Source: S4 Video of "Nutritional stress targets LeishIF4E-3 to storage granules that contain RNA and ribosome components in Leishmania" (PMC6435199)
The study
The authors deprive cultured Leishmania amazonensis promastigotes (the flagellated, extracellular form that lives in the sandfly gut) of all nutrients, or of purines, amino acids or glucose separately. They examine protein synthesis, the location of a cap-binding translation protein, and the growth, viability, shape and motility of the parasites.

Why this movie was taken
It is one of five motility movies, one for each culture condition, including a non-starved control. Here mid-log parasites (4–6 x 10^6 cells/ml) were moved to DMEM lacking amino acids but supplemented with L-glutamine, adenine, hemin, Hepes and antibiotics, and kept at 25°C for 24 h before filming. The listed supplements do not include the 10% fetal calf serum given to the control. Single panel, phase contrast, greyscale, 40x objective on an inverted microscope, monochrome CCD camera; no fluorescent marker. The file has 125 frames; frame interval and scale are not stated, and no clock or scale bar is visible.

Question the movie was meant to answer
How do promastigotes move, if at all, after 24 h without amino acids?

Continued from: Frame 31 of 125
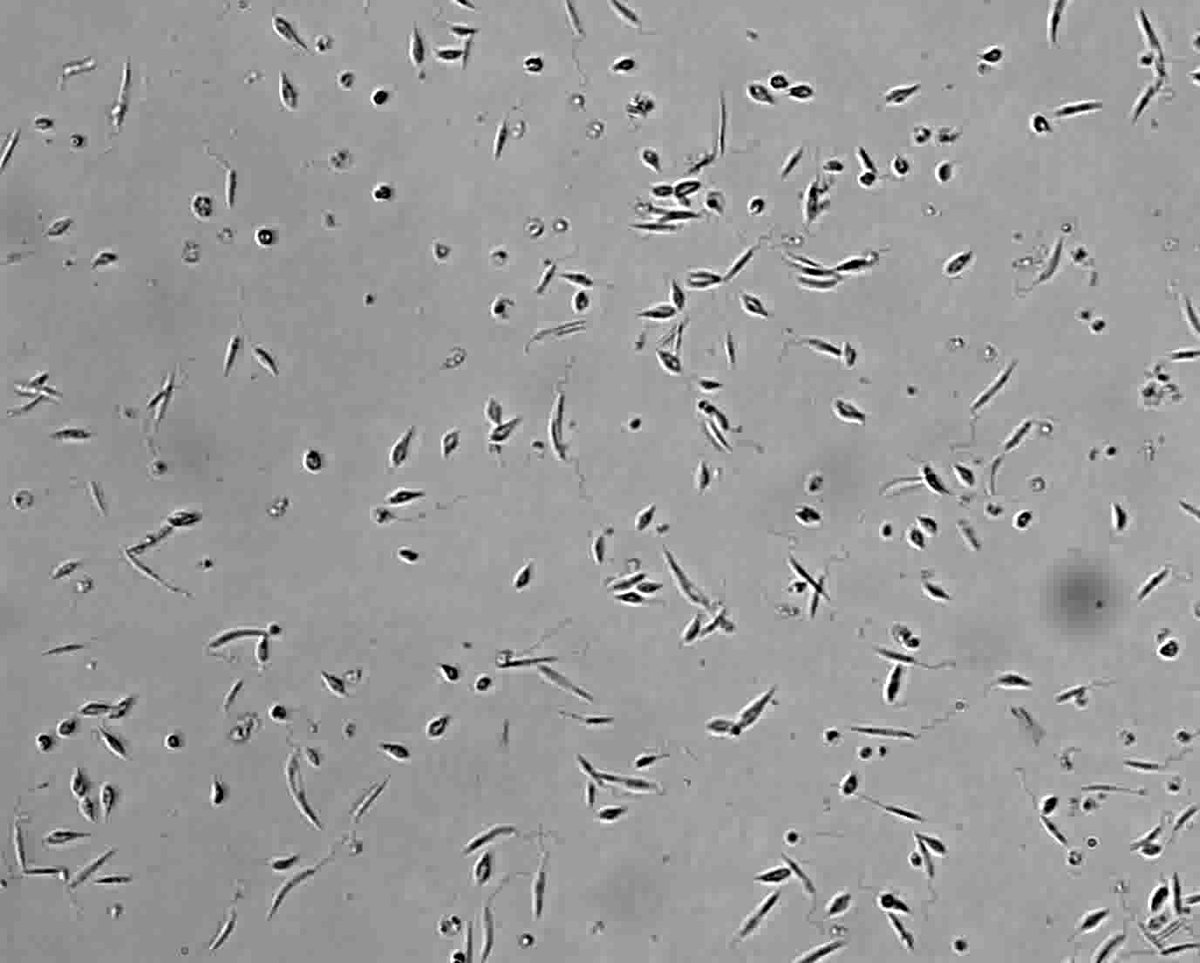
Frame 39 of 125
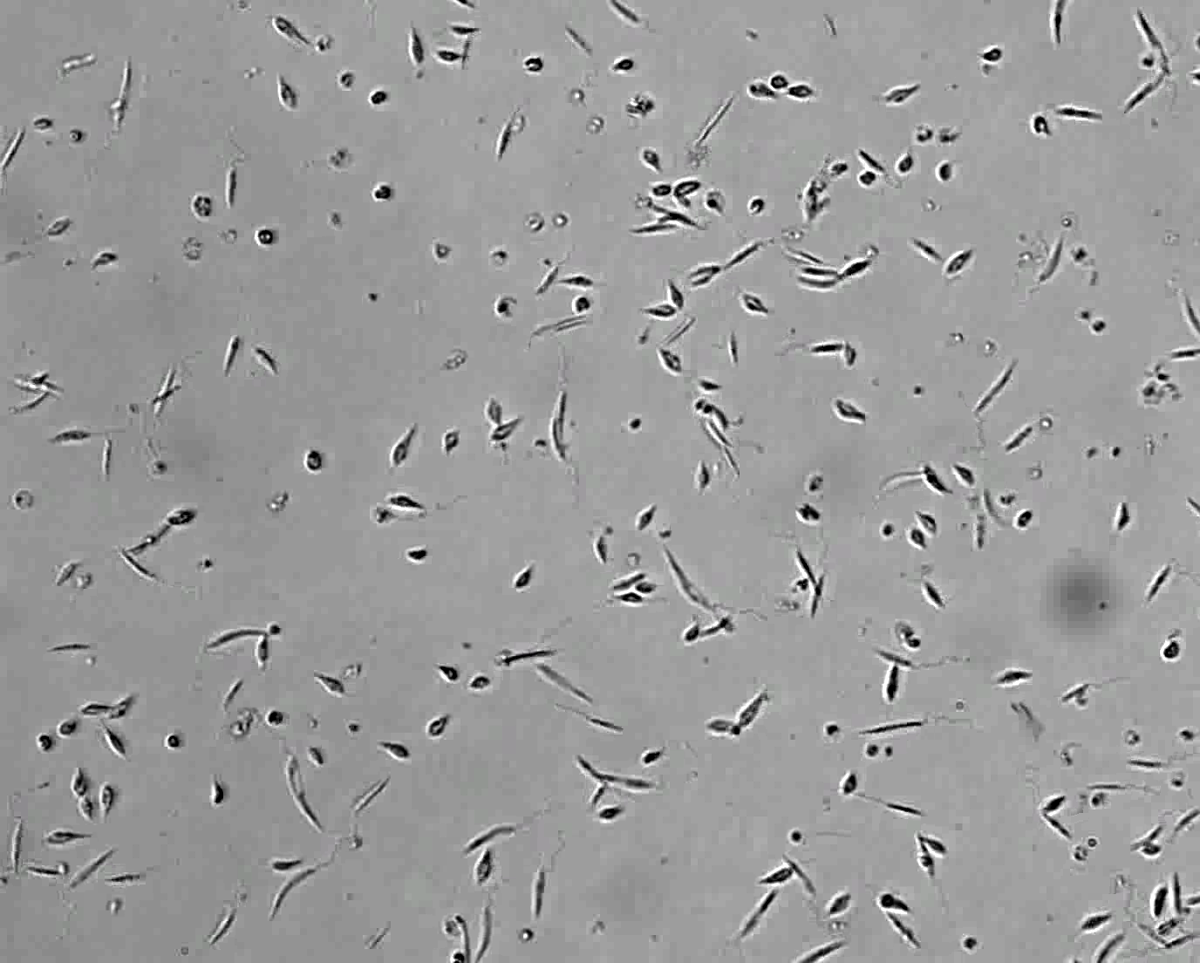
At least three promastigotes are now cruising at a similar pace, most of a body length per frame. Cells that can still swim therefore seem to share comparable thrust, and weakening looks uneven across the population. The pale cell below the centre holds a nearly straight course for about six body lengths toward the lower edge. The upper-centre swimmer first stalls and swings round beside a cluster, then runs off in a new direction past it. This could be a switch to base-to-tip beating, though the wave direction cannot be read here, or a deflection by neighbours.

The parasite that lay across the granular clump by the long upper cell turns about there, then swims away toward the upper edge, leaving the clump attached behind it.

At right, the curved elongated cell parts from its second end-to-end partner and moves about two body lengths to a rounded cell. Both of its alignments were therefore temporary contacts between separate cells. The two-flagellum cell remains in place, as do most rounded cells.

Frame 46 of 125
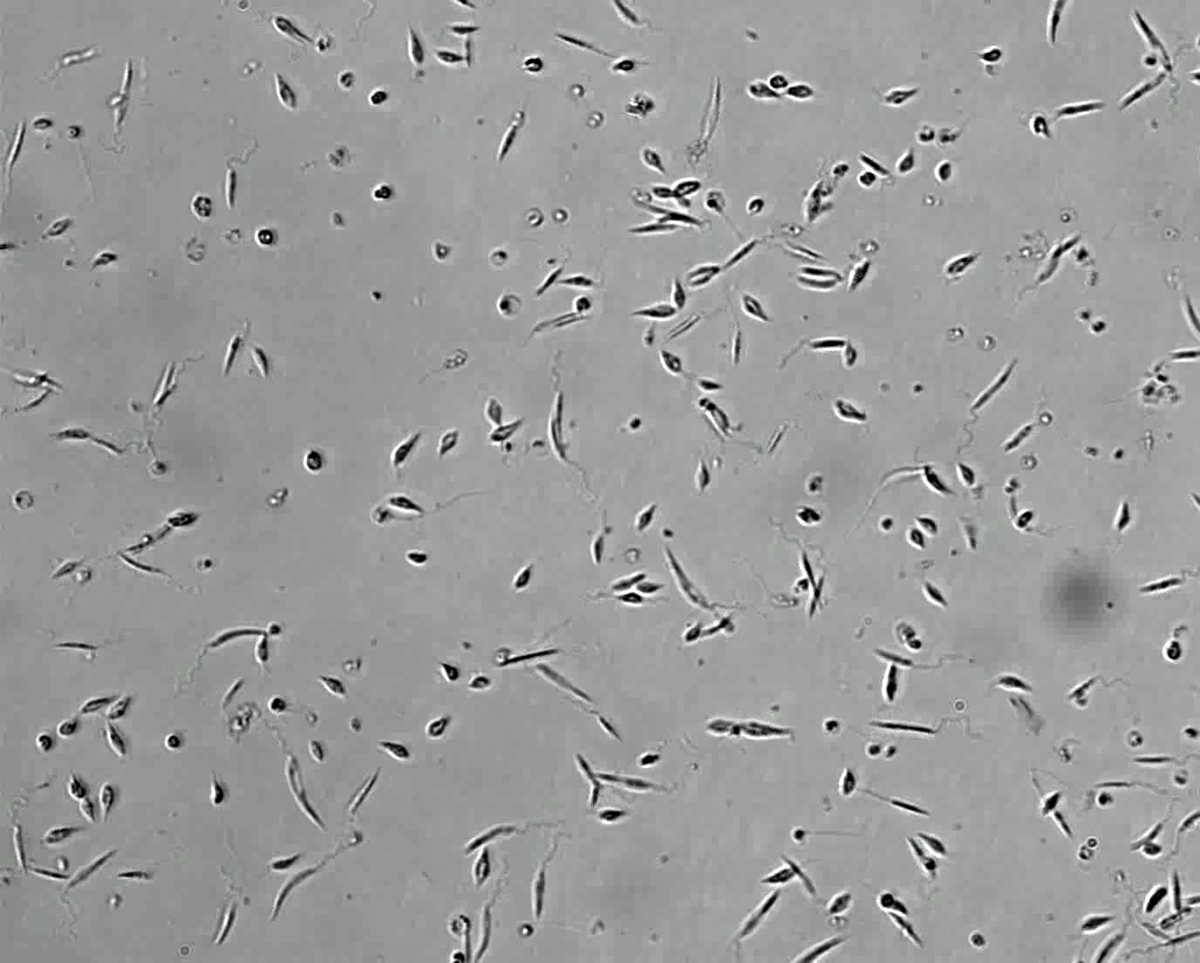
The parasites show a graded range of performance more than a simple swim-or-stop split. The swimmer that turned at the upper cluster passes an ovoid cell at upper right, halts for a few frames at granular material, then moves on to the pale cell beside it, about four body lengths in all. A pale, slender cell, probably one that peeled off the central cluster, manages only a body length or two while turning. Its weaker progress could reflect poorer coordination, falling ATP or drag, which softens the earlier suggestion that swimmers share a similar pace. The runner below the centre leaves across the lower edge.

Below the centre, the touching pair swings from a V to end-to-end alignment without coming apart. Its junction behaves as a flexible hinge, from either adhesion or unfinished division. The two-flagellum cell still reshapes its waves in place.

Several rounded or pale oval bodies now show flagella, probably because heavy file compression had hidden them and is easing; rounding need not mean flagellar loss. The rounded cells with straight flagella still keep them straight, so having a flagellum does not ensure that it beats.

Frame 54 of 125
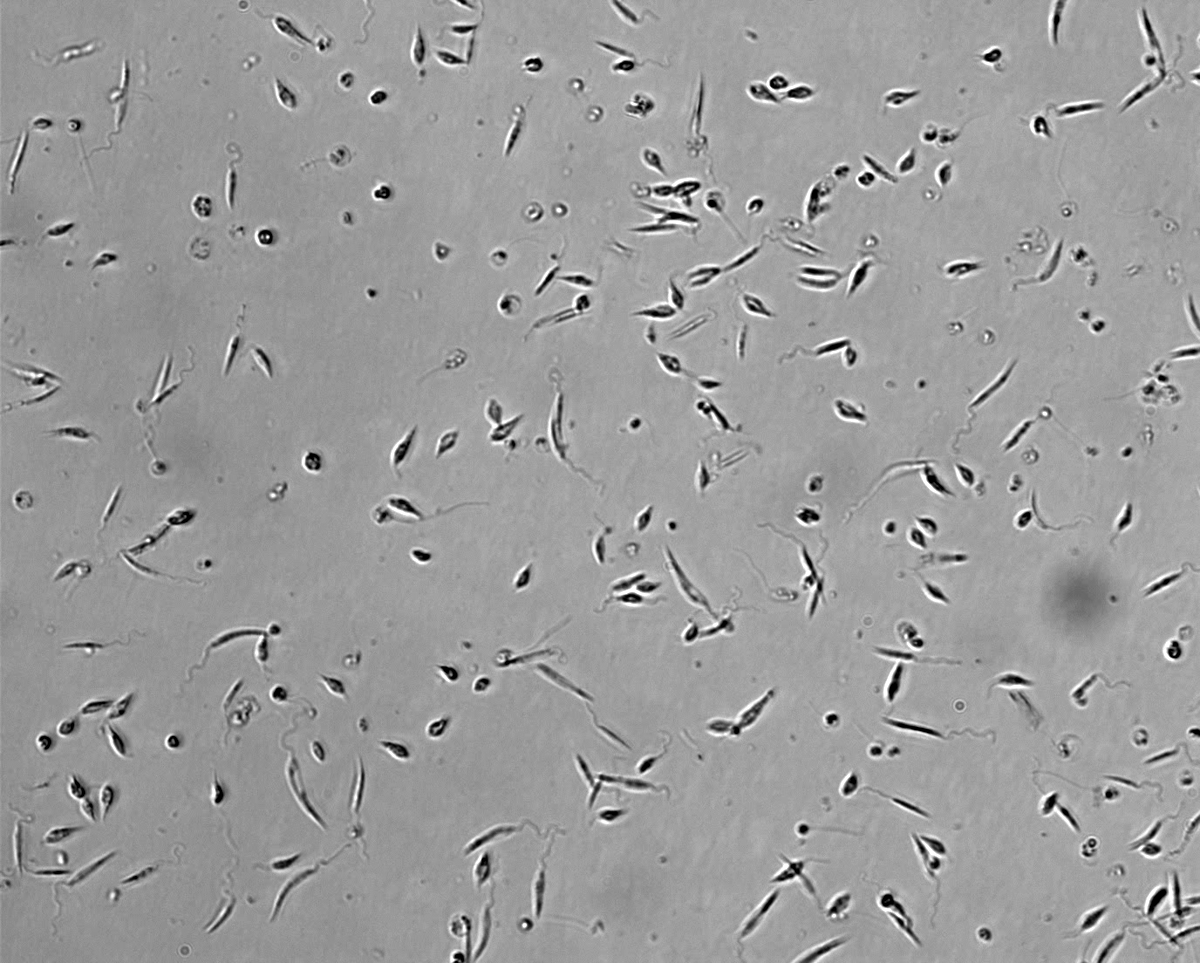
Directed swimming continues in one parasite while most active cells turn without travelling. A thin, pale promastigote enters across the upper edge and runs about seven body lengths through the upper centre in near-even steps, passing between rounded cells toward the chain of elongated ones. The swimmer that had reached the granular material pivots there for several frames, its flagellum swinging through a wide angle, then leaves on the far side, so pivoting was a pause between runs.

The pale cell that peeled off the central cluster swings through a large angle beside the same neighbours but ends only about a body length or two away. Another pale cell, to its right, rotates from upright to nearly horizontal and sharpens as it settles into the focal plane. Their axonemes may be beating asymmetrically, though drag at the surface could also turn them.

The touching pair below the centre folds back from end-to-end into a V within about three frames, strengthening the hinge reading without showing whether the link is adhesion or unfinished division. An ovoid cell just left of that pair now shows a wavy flagellum, so shortening of the body has not always abolished the flagellum. The two-flagellum cell and most rounded bodies stay put, and the straight flagella remain unbent.

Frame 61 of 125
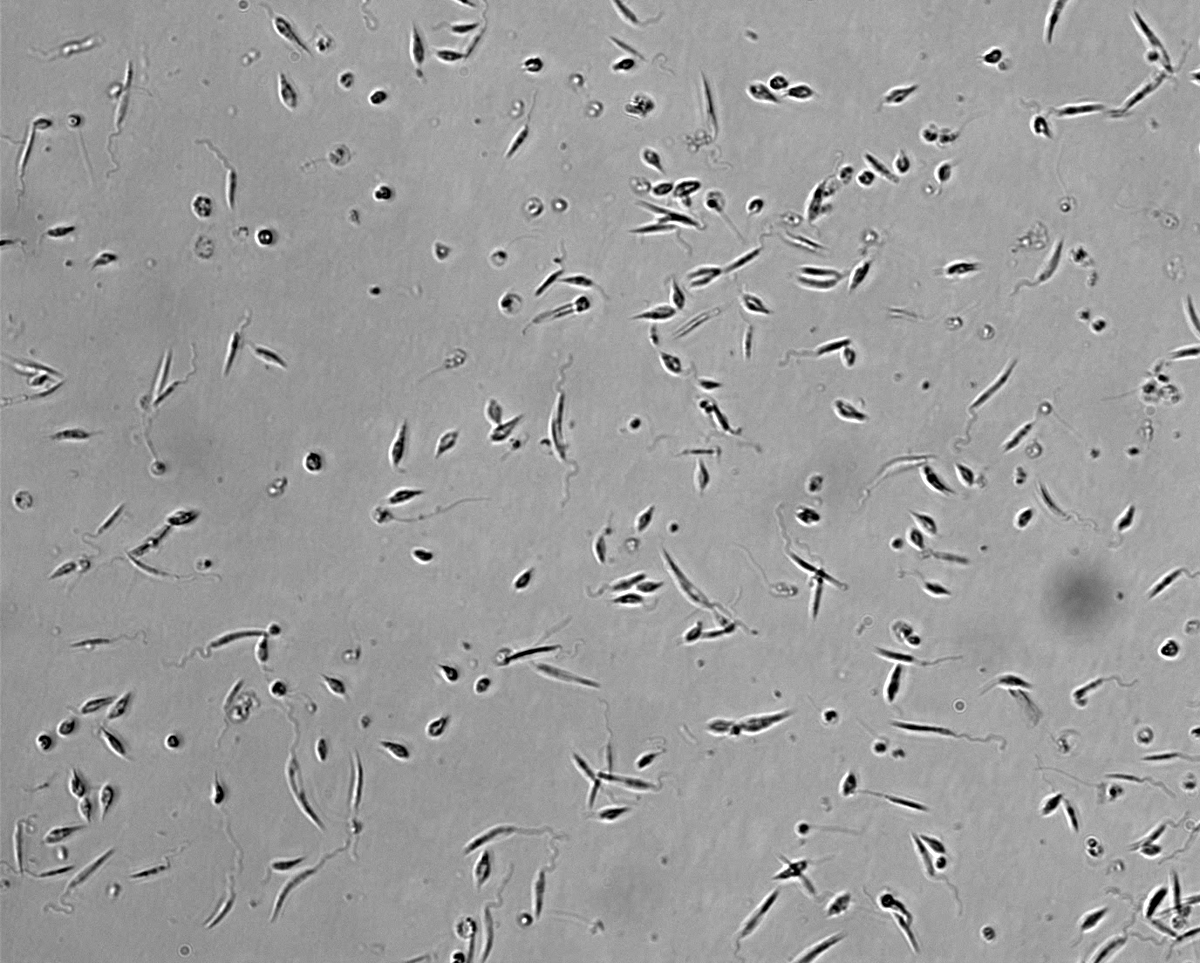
Directed swimming remains available to a few parasites after amino acid loss. The thin promastigote that entered from the upper edge crosses from the upper centre toward the right, passing the parallel elongated cells and covering seven to eight body lengths at nearly constant steps. That steadiness requires well-coordinated axonemal waves, with no sign of its ATP supply failing over this record. At the right, the swimmer that left the granular material, probably followed correctly along the field's edge, loops round and reaches a slender cell at upper right after several body lengths.

The pale cell that was turning below the cluster now swings nearly horizontal, sharpens and slides about a body length with its flagellum leading, crossing the tip of a spindle-shaped neighbour. Tilting between planes, as well as weak thrust, could therefore explain its slow progress. The touching pair below the centre opens again to nearly end-to-end without separating.

The two-flagellum cell reshapes both waves in place. The rounded body near the lower edge holds its straight flagellum unmoving, as do others like it, so axonemal inactivity in rounded cells is not a single-cell oddity.

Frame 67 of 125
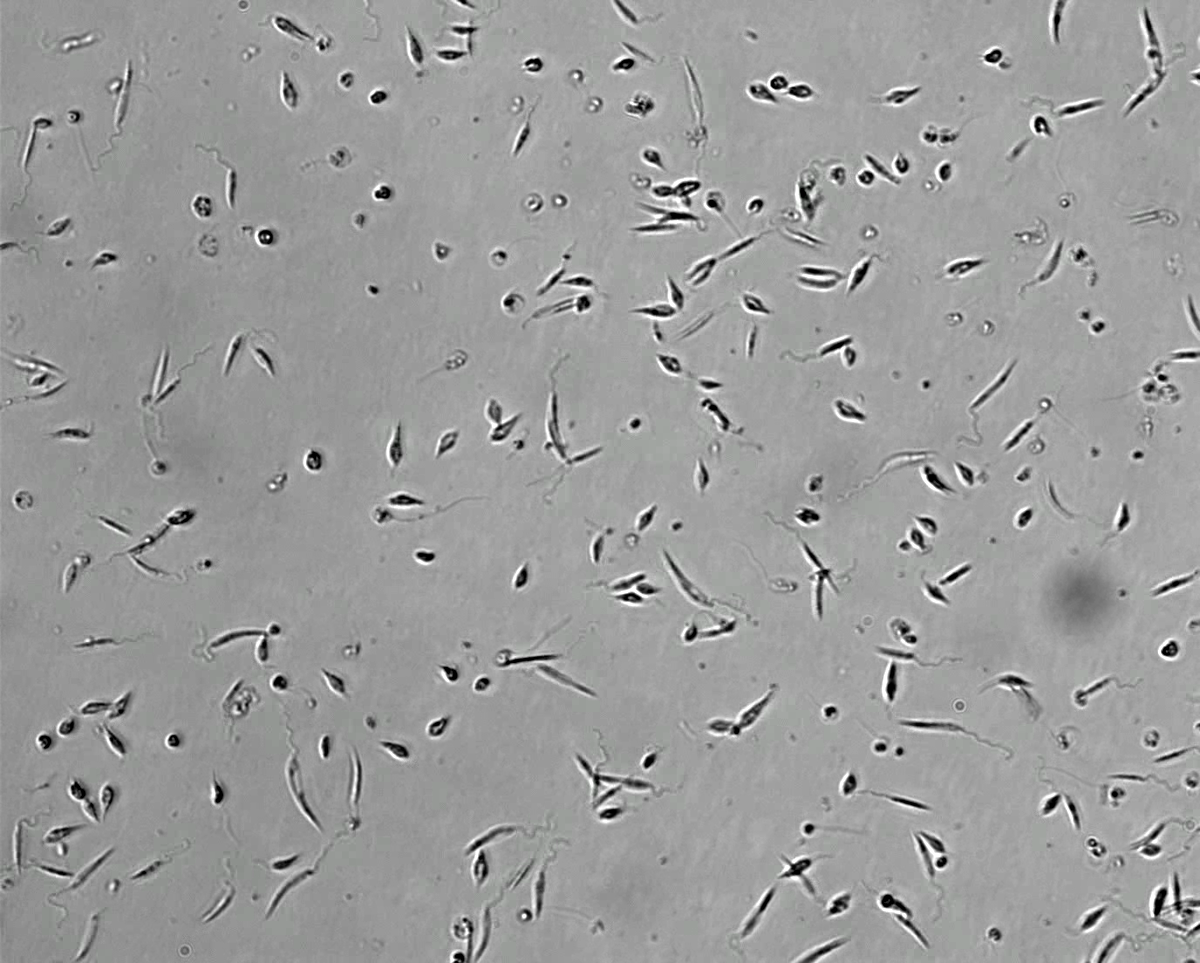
The pale parasite that had been turning slowly below the central cluster now makes a directed run, so its slow progress was not a permanent loss of propulsion. It swims flagellum-first for about three body lengths and reaches the lower end of the two-flagellum cell, where the flagella appear to cross. Its axoneme must be sustaining coordinated propulsive waves. The earlier delay therefore probably came from tilt, contact or a reorienting beat. It still gains only about half a body length per frame, slower than the pale swimmer on the right, which continues on toward the right edge. Two more swimmers enter across the lower edge, one weaving past the elongated cells there for about three body lengths. The travellers are thus being exchanged with the surrounding culture.

The two-flagellum cell does not move when reached and keeps reshaping its lower flagellum. Below the centre, the touching pair stays nearly end-to-end at first, then folds over the last few frames without parting, so the hinge bends repeatedly. Most rounded bodies hold position, and the straight flagella remain unbent, further supporting axonemal inactivity in those cells.

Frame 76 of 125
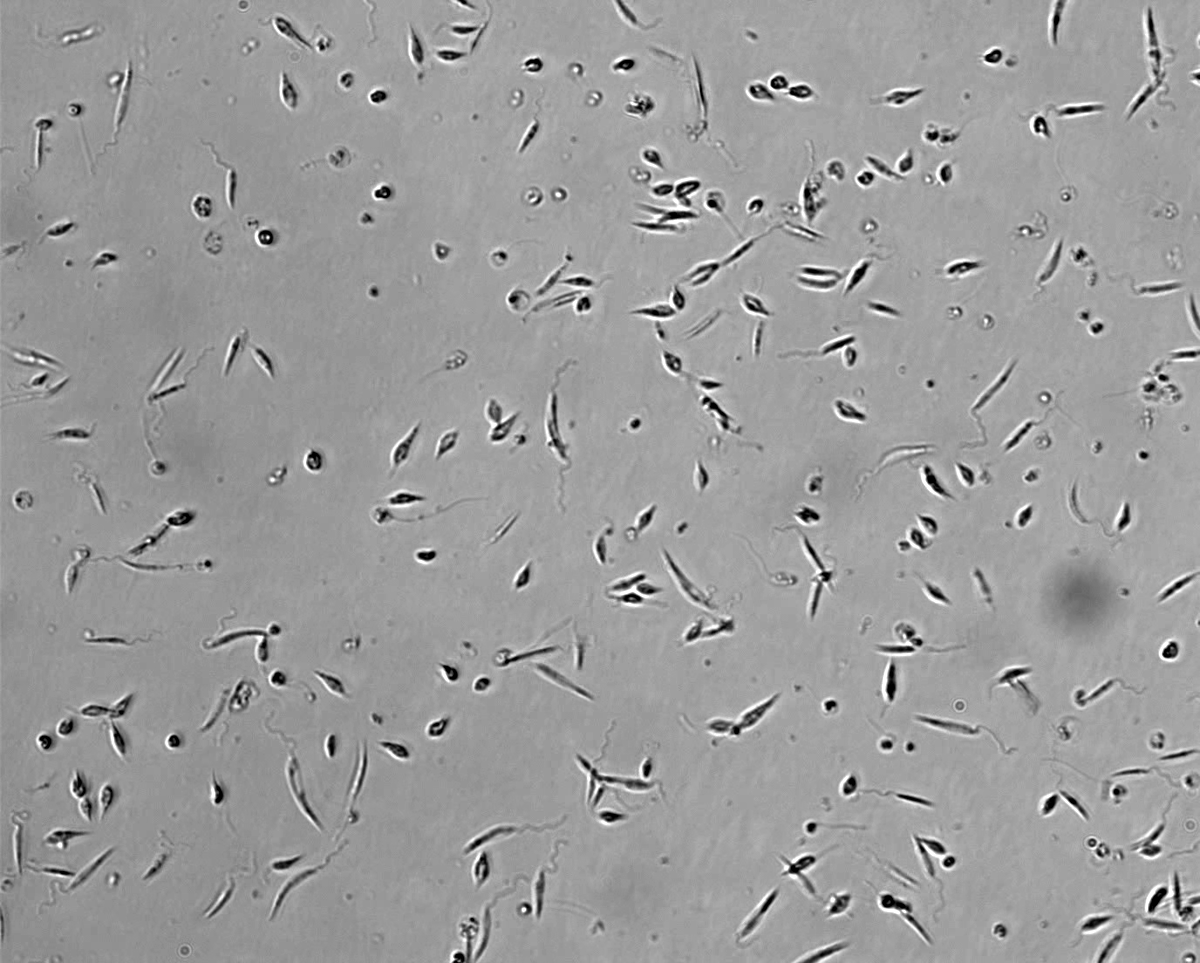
At least five promastigotes travel during this interval, so propulsion is commoner than a short look suggests, though still a small minority. The parasite that ran into the two-flagellum cell swims on past it, so their crossed flagella were another passing contact; it ends about three body lengths away, slowing in the later frames. The two-flagellum cell stays put, so whatever cancels or holds its thrust was there before the encounter.

The swimmer that entered across the lower edge runs on about six body lengths, crossing two long cells left of centre. A pale, curved one covers a similar distance at lower left, past rounded cells to a granular one, at a steady half to two-thirds of a body length per frame. A third advances from the lower right edge more slowly, and the swimmer that had reached the slender cell at upper right leaves it, turns twice and ends below the parallel pair.

At right, one of two touching cells swings round, detaches and settles about a body length away. This link was reversible. The pair below the centre flattens, then folds again without parting, so its hinge is more durable. The straight flagella remain unbent.

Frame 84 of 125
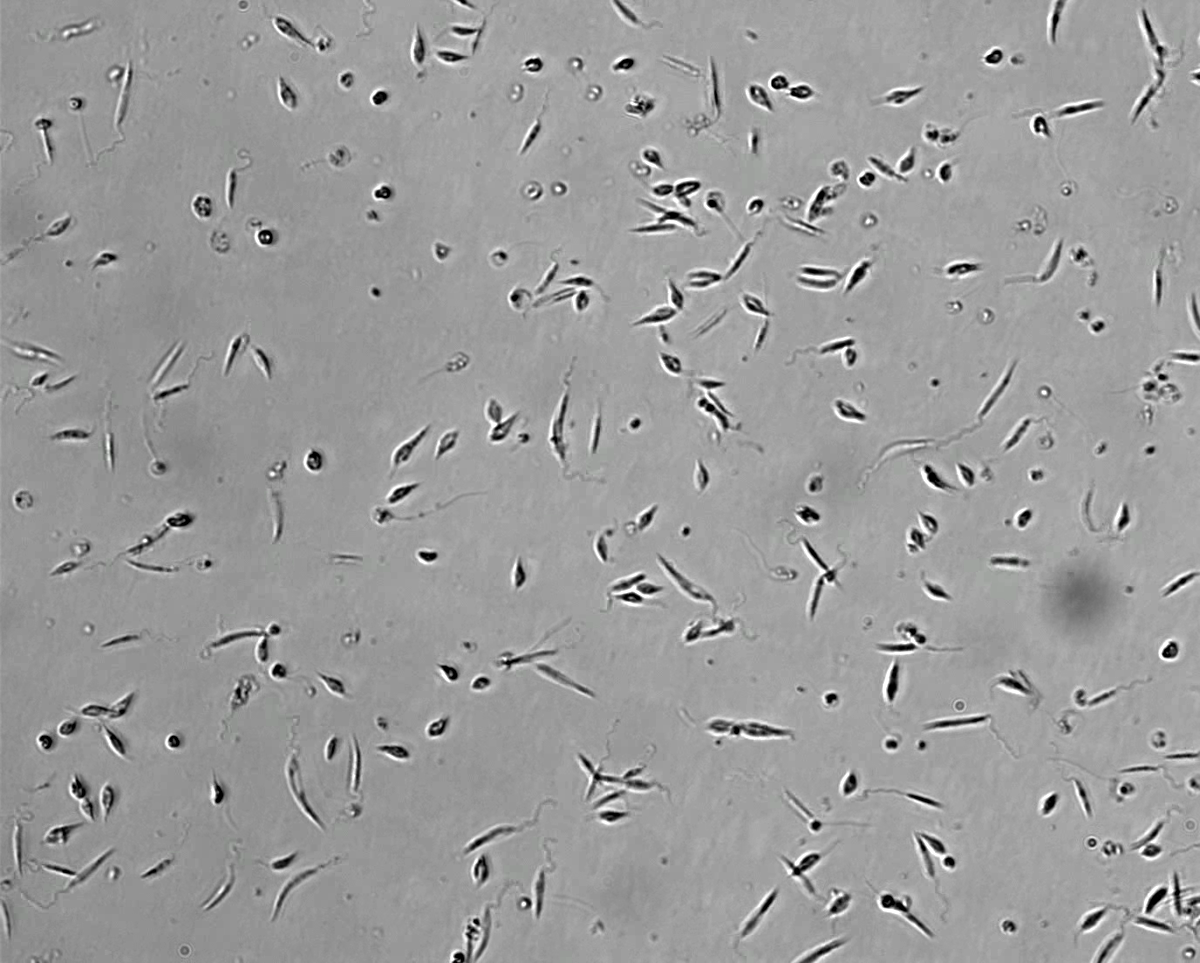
Five parasites swim at once here, and all were already under way, so the travelling fraction is a small set of persistent swimmers. The one below the parallel pair covers six to eight body lengths, curving from a sideways course to a steep upward one past the chain of elongated cells. The pale, curved swimmer at lower left passes the granular cell without stopping and runs on about five body lengths past another group. The one that crossed the two long cells runs up to the two-flagellum cell in steady steps. The slower cell that had passed the two-flagellum cell earlier regains about half a body length per frame, and a long-flagellated cell from lower right advances about two body lengths, crossing the rounded body with the straight flagellum. Their similar steadiness points to working axonemes and sufficient ATP in each.

Near the right edge, another cell pivots about a quarter turn with little travel, so its beat turns it without carrying it forward. The two-flagellum cell still reshapes its waves in place. The hinged pair unfolds to end-to-end and stays so. Most rounded bodies hold position, and the straight flagella remain unbent.

